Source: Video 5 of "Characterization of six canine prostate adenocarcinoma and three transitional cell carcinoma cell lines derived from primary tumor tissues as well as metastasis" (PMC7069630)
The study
The authors profile nine cell lines grown from dog prostate and bladder carcinomas, comparing them with the original tumour tissue and testing growth, marker proteins and responses to doxorubicin, carboplatin and meloxicam.

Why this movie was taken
It is one of nine movies, one per cell line, that record morphology and growth behaviour in culture. The line here is Metadcarc1511.2, from a sublumbar lymph node metastasis of a prostate adenocarcinoma. Cells were seeded at 7,500 per well in a 96-well plate. The movies belong to the basic description of the lines; no drug treatment is described for them. Single greyscale live-imaging view without a described fluorescent marker, 100x magnification, same position imaged every 15 min for a stated 72 h; the printed clock (days:hours:minutes:seconds) runs from 0 to about 69.25 h. Many frames are probably repeats (559 frames, about 278 distinct). Scale bar 100 µm.

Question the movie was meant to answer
What do these cells look like, and how do they grow, attach and arrange themselves in culture over about three days?

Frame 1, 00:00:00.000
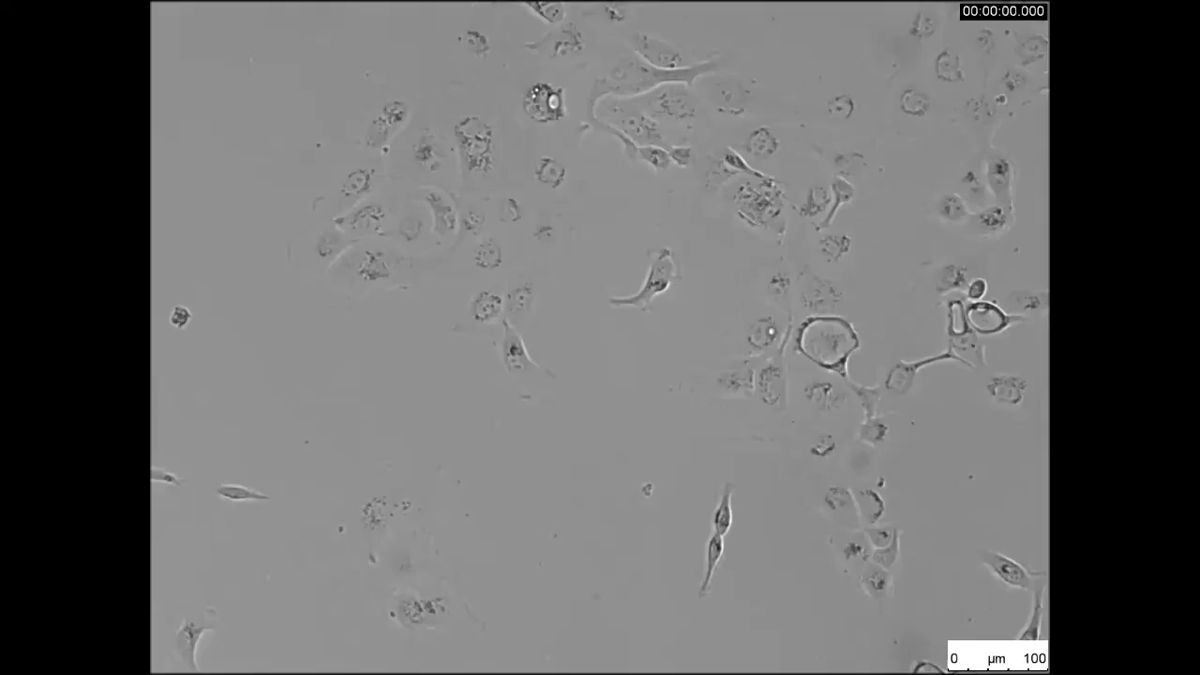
These are dog prostate adenocarcinoma cells from a lymph node metastasis, growing without treatment on plastic. Carcinoma cells of this kind attach through integrin-based adhesions, spread by actin-driven protrusion, and multiply until they meet. How strongly they hold one another through junctions such as E-cadherin contacts decides whether they form epithelial islands or scatter as single cells. The three-day recording tests which of these this line does, and how fast it fills the space.

At clock zero most cells have already attached and flattened, so they probably had time to settle before imaging began. The culture is sparse and its cells differ in form. Many are so thin that only the granular organelles around the nucleus give contrast, and their margins fade into the substrate. They gather in loose groups with open ground between them. Others are spindle-shaped or drawn out into long processes, a form suited to migration, though no movement can be judged yet. Some cells on the more crowded side border large, clear, sharply outlined compartments, the biggest about 60 µm across. These could be giant vacuoles that push the cytoplasm into a thin rim, or fluid-filled lumens enclosed by cells; later behaviour may separate these. A few small, compact bodies could be poorly attached or dying cells.

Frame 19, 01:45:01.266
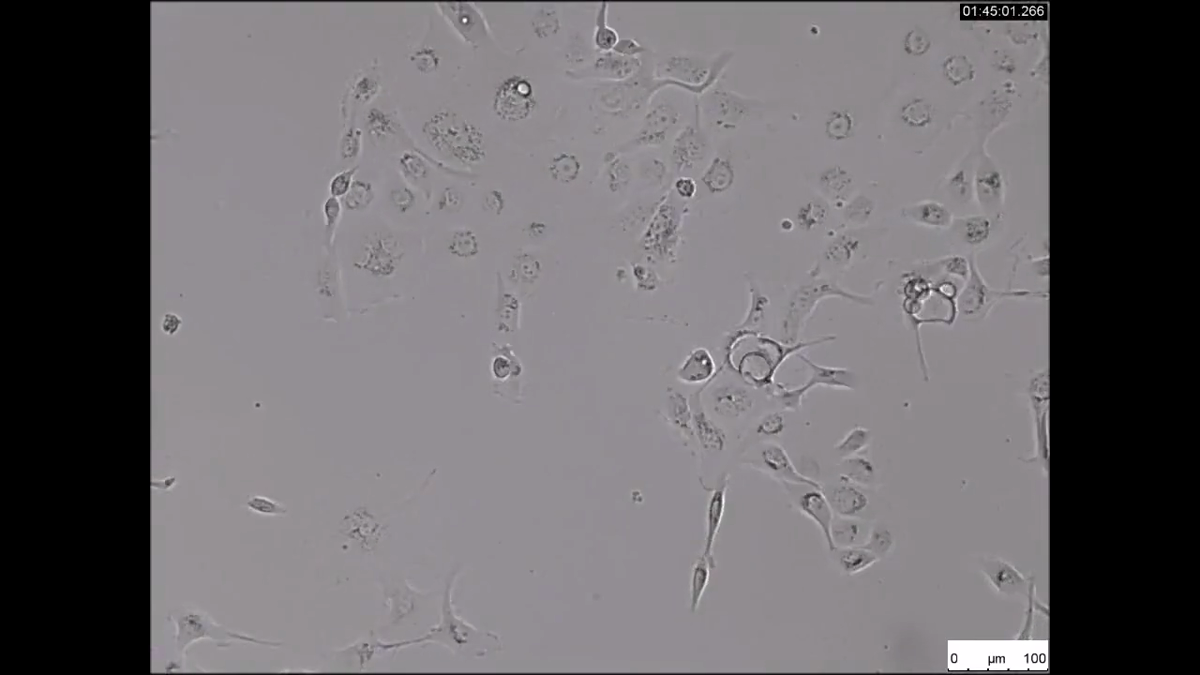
This line is both motile and dividing. Most cells crawl without breaking from their loose groups, which suggests weak junctions that let neighbours slide, and several shift tens of micrometres, enough to close part of the central gap. Actin protrusion at the front with myosin-driven retraction behind probably powers this.

Two cells divide, in different ways. Below the upper group, a spread cell pulled in its processes, was a smooth sphere by 45 min, split into two at 1 h 15, and its daughters are already respreading: mitotic rounding and cytokinesis. At the group's margin, one of the stretched spindle cells formed a bar across its middle by 1 h 15, probably a metaphase plate, and pinched into two bodies by 1 h 30 without first becoming a full sphere.

The largest clear compartment persisted while travelling about 70 µm with its cells, changed shape, and now shows a second ring inside. That argues against a fixed gap but does not decide between vacuole and lumen. Stretched processes also arch around bare substrate beside it, so looping cells may form some rings.

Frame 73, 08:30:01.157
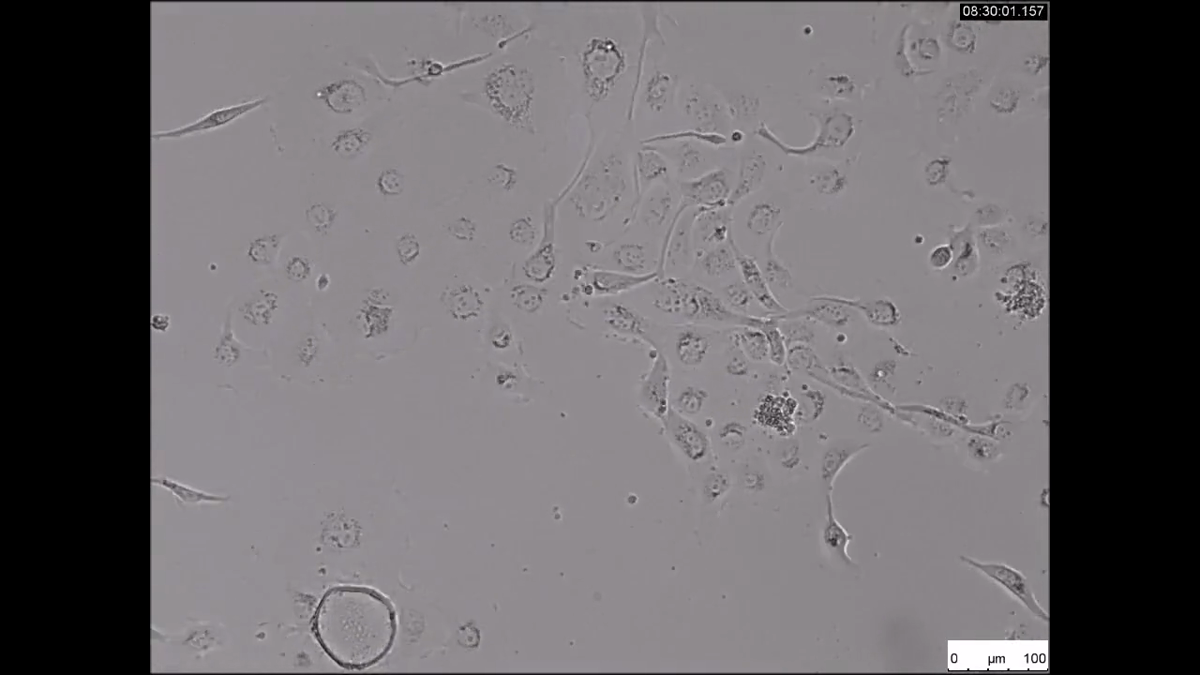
The system is losing cells and making new ones at once. At least six cells divide: about 2 h 15, 2 h 30, 3 h 45, 4 h 15, 6 h 30 and 8 h. Some round into spheres first; others pinch while still spread or spindle-shaped. Their daughters flatten within about an hour, so growth adds to the cover.

Both large ringed structures on the crowded side persisted for hours, then gave way to dark, granular, blebbed clumps between about 6 h 15 and 7 h 15. This is probably death with membrane blebbing and fragmentation, so these rings look less like stable gland-like lumens. Before collapse, faint granular material resembling a flat cell's organelles lay inside them, and one ring tapered into a long process. An elongated cell may therefore wrap around a neighbour, or a giant vacuole may overlie cytoplasm; engulfment remains possible. A third ring, about 85 µm across, has moved in from the edge and is still intact.

Elsewhere, flat cells advanced outward from the sparse group while keeping their spacing, and spindle cells aligned into a chain linking the formerly separate groups. Weak, changeable contacts probably permit both behaviours.

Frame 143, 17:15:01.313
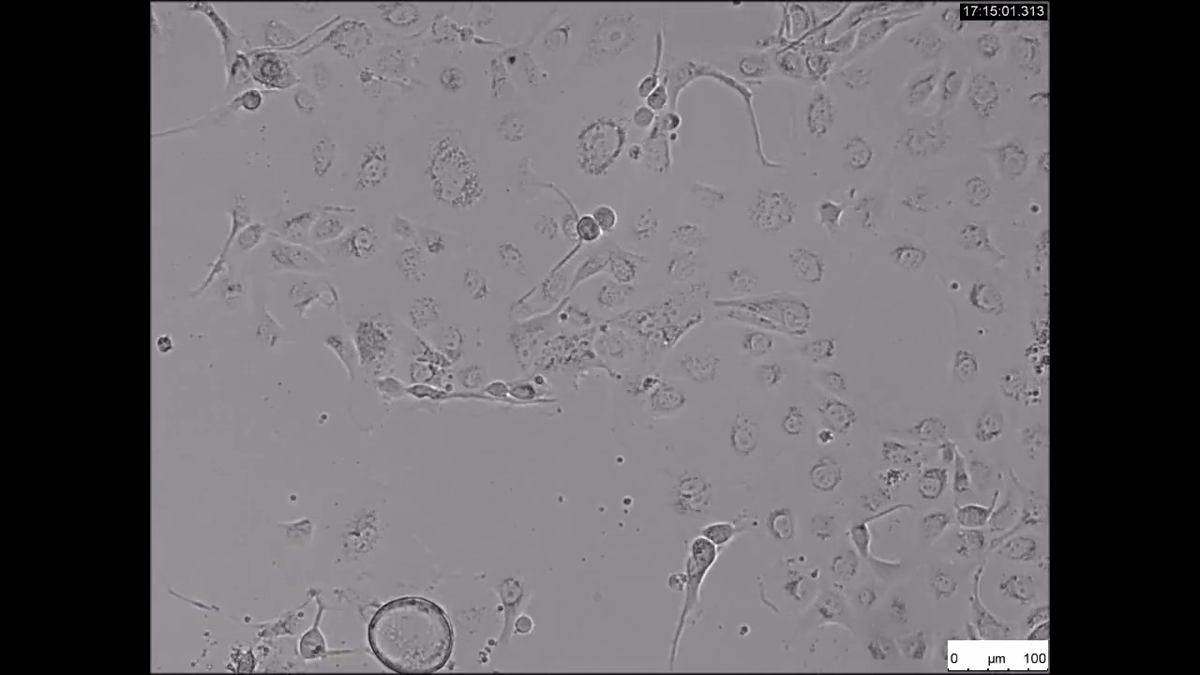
The population is turning from loose clusters into an evenly spaced, flat layer, and division is clearly helping. At least seven cells divide between 10 h 45 and 17 h 15. Two divisions near 12 h 30–13 h turn the open lower corner into closely set flat cells. Among the central cells, one rounded by 15 h 45 and split by about 16 h 45, so the touching spheres there now are its daughters; two other cells, lower down and near the upper edge, divided within the same hour. The number of cell bodies in the field is roughly twice that at the start, although entry from the edges contributes.

The spindle chain broke up between 10 and 11 h, and cells dispersed over the crowded side while the lower central ground stayed open. Such even spacing suggests weak adhesion and perhaps contact repulsion. Spindle cells still align along the free margin, so the two shapes coexist.

Both blebbed clumps had scattered into particles by 10 h, supporting death. A cell beside the surviving ring carried several clear vacuoles at 14 h 15 and 15 h 45, and dark granular remains now lie nearby. This favours a vacuolating, then dying, path for some cells, but the ring itself remains intact, having drifted about 65 µm.

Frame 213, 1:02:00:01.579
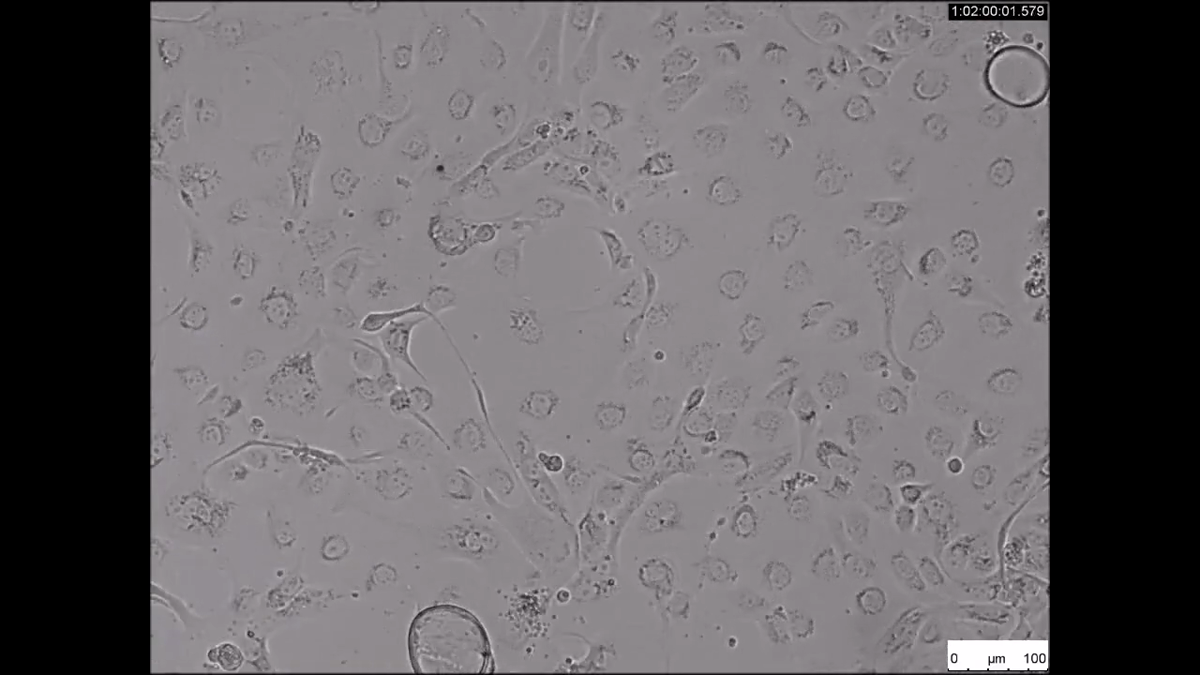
The sheet has now closed the open lower ground by flowing into it while its cells keep dividing. A giant flat cell, its granules spread over about twice its neighbours' width, travelled roughly 250 µm downward and to the side, about 30 µm/h. Neighbouring cells shifted the same way while debris at one edge barely moved, so this is migration. The spindle-lined margin bowed forward until about 20 h, then broke into flat cells that filled the gap by 24 h. Probably free space biases protrusion at the front and cells behind follow, although some elongated cells remain among the flat ones.

The two touching spheres among the central cells flattened side by side by about 18 h 30, as daughters do after cytokinesis. At least five more cells divided, near 19 h 15, 19 h 30, 19 h 45, 22 h 15 and 22 h 45, so proliferation is adding cells as migration spreads them.

Death continues too. At 20 h 15 a separate blebbed body sat on the long process beside that pair; a compact dark body then lay apart from it, probably a dead cell, while the process persisted.

The old ring is still intact, and a second, clear inside, entered from the edge by 23 h, so such structures can outlast a day.

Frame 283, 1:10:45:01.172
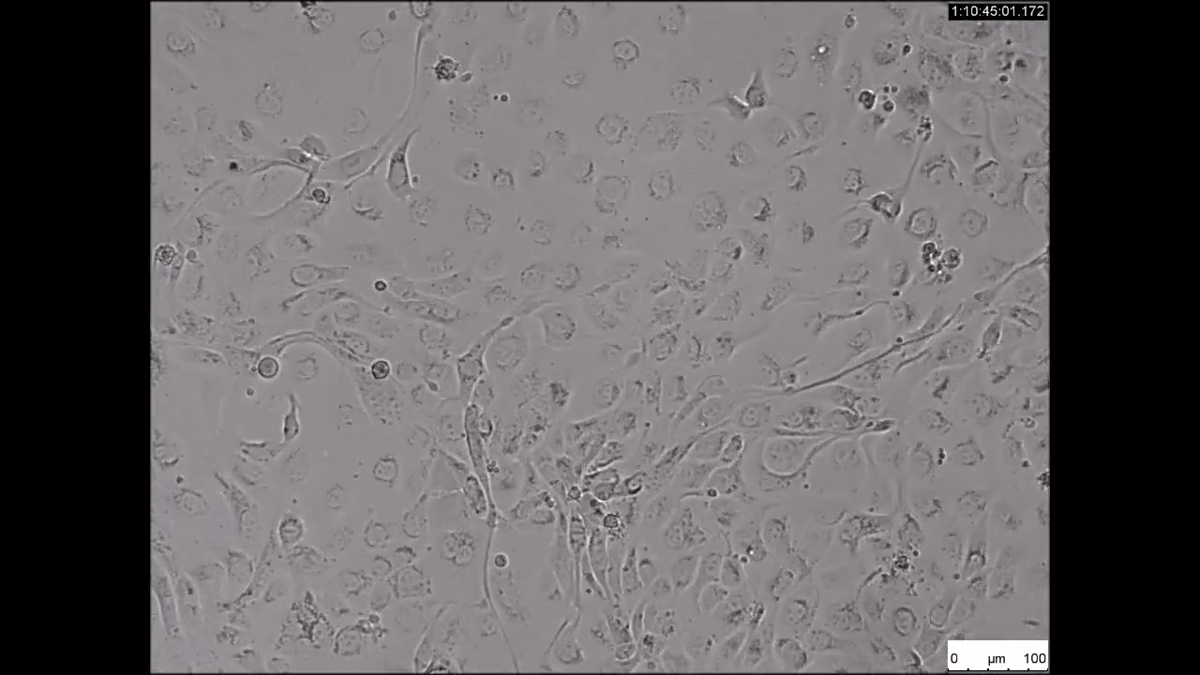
The whole layer is now flowing toward the sparse side, with an incoming crowd overtaking slower residents. The dense crowd entered from the lower right corner after about 28 h and swept inward, its front advancing roughly 250 µm, about 30 µm/h. Spindle cells at that front lined up along it into a continuous band, probably elongated where faster cells press on the residents. Behind it, cells have begun to flatten and space out again. Flat cells in the upper half drift the same way, carrying a dark body about 200 µm, while those ahead of the crowd on the sparse side turn downward. The lower ring hardly shifted while cells streamed past, so this is tissue flow, not stage drift.

Influx explains much of the crowding, but division continues: two spindle-shaped cells pinched into pairs, near the upper edge at about 33 h 15 and near the sparse margin at 33 h 30. The smooth spheres riding the spindle chain behave differently. They stayed undivided, one for over four hours, and one became granular, so they are more likely detached or dying cells than mitotic ones.

The upper ring buckled and vanished between 27 h 30 and 28 h 45, leaving only a small bright remnant. That fits a fluid-filled structure emptying. The lower ring shrank and is now gone, although it may have left the field.

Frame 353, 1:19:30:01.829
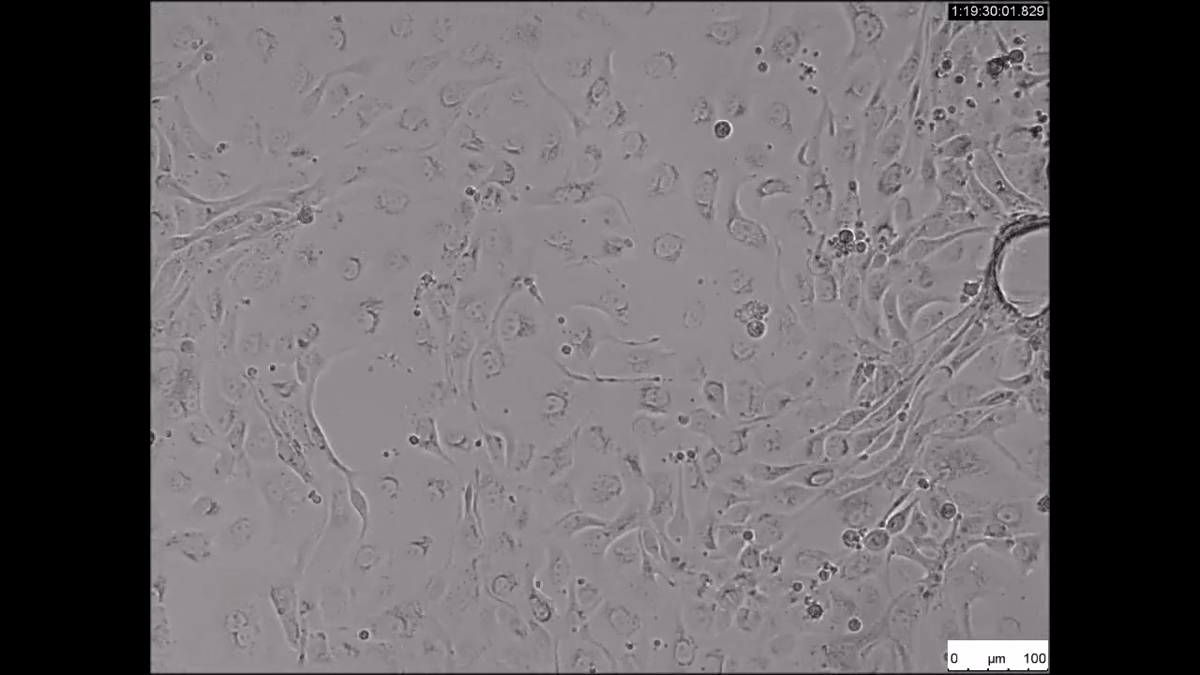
The layer is now coming under local tension around a large ring that the incoming tissue brought with it. The ring appeared at the crowded edge by 40 h 30 and has moved inward. It is roughly 100 µm across, with a thick, dense wall, and elongated cells converge on that wall in parallel bundles. This one is therefore probably multicellular rather than a single vacuole: contracting cells may gather the sheet around a clear hole or fluid-filled space, although contents and depth are unresolved.

Flow toward the opposite side continued, then slowed. A blebbed dead-cell cluster rode about 150 µm inward by 39 h, then barely drifted as cells packed and aligned behind it. The old spindle band thinned to a beaded thread and shortened to a remnant, as if overstretched and partly detached. Ahead of it, the lower crowd spaced out, and a gap reopened beside a long, curved cell.

Cells still divide within the moving layer. At about 43 h a spindle cell on the sparse side and a cell in the lower crowd each pinched into two, and another probably did so near 40 h 30. Many of the small round bodies gathering on the crowded side stay undivided and are more likely detached or dying, so influx and division both build the crowd.

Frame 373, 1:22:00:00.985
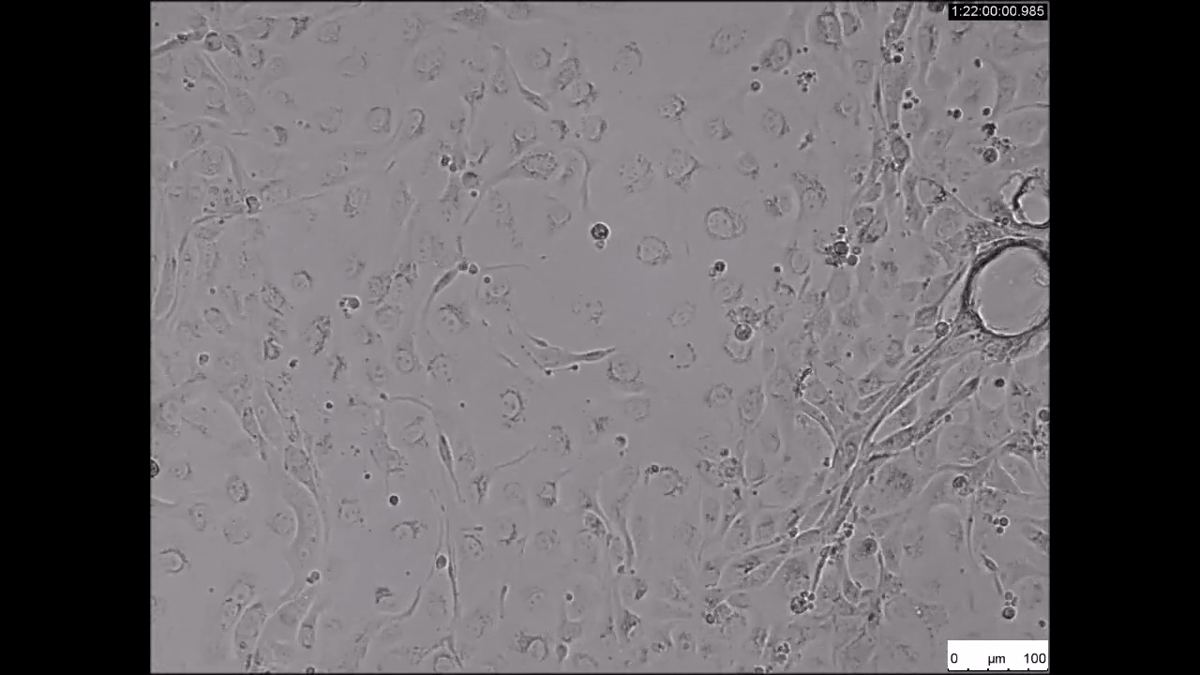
The tissue around the large ring is drawing itself into a tighter cord, which strengthens the case for contraction across many cells. The loose fan of elongated cells leading from the ring condenses into fewer, thicker bundles and swings to a steeper angle, while the ring moves about 30 µm inward. The blebbed dead-cell cluster nearby barely shifts, so this is local rearrangement. Actomyosin pulling probably aligns the cells, although continued pushing from the crowd could also turn the cord.

A second, smaller ring, roughly 45 µm across, entered beside the first from 44 h 15. Dense cell material joins their walls and elongated cells run into the junction, so both seem to sit in one tensioned network.

Away from the cord, alignment relaxes: the spindle bundle on the far side thins, and flat cells occupy the reopened gap. The beaded remnant is now a short forked cell, so at least part of it was probably a live cell retracting rather than debris.

In the flat layer, a spread cell narrowed, showed a bar across its middle at 45 h and pinched into two by 45 h 15, so division goes on beside the cord. By contrast, a smooth sphere stayed undivided and moved about 80 µm within half an hour, suggesting loose attachment.

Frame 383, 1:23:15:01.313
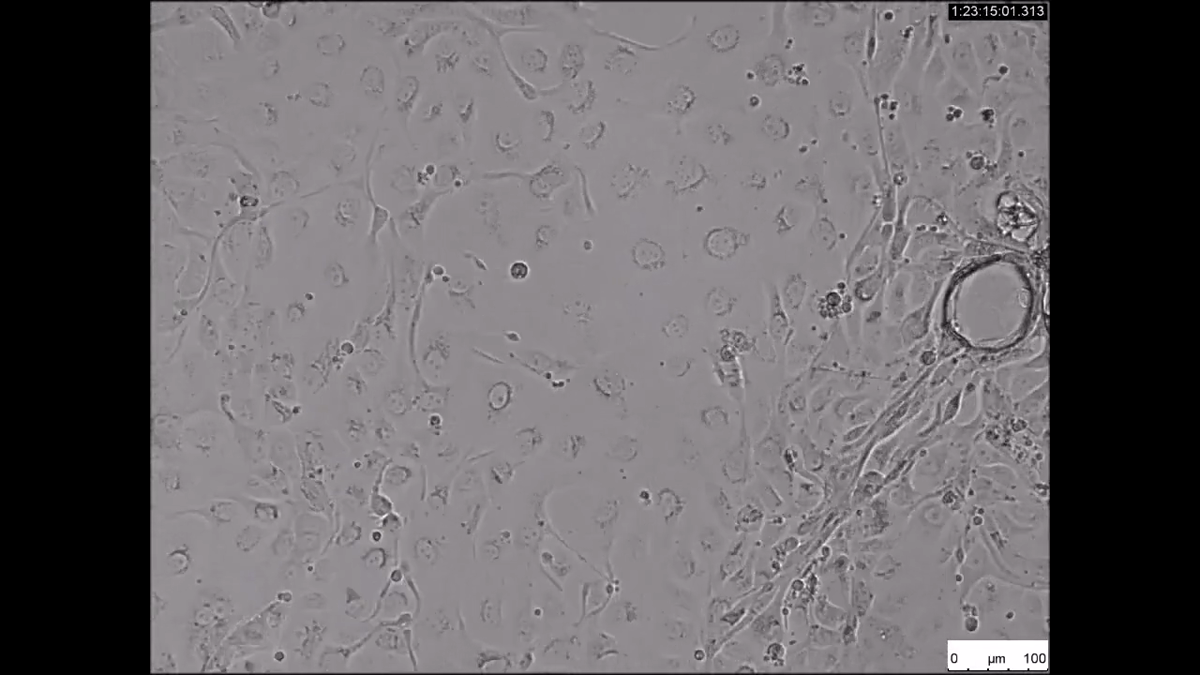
The smaller ring is now failing while the larger one beside it holds. Partitions appear inside it by 46 h 45, and within half an hour its clear interior is a cluster of bubble-like compartments with dark granules. This resembles the earlier ring collapses into blebbed clumps. It could be a vacuolated cell dying, or cells blebbing into a lumen as its wall fails. The large ring keeps its width and moves about 30 µm further inward, and another curved wall is entering behind it.

The cord is stretching rather than only condensing: it runs straighter and further from the ring, and lens-shaped gaps open between its strands. A side branch withdraws, drawing attached debris toward the cord. The blebbed dead-cell cluster now moves steadily, about 60 µm roughly along the cord's direction, so tissue beyond the cord is flowing too.

Beside that cluster, a very flat cell has lost its granular ring, and a dark clump at 46 h 30 becomes a short bar by about 47 h: probably chromosomes gathering into a metaphase plate while the cell stays spread.

The forked remnant has flattened into a granular spread cell, strengthening the case that it was alive. The drifting sphere remains undivided.

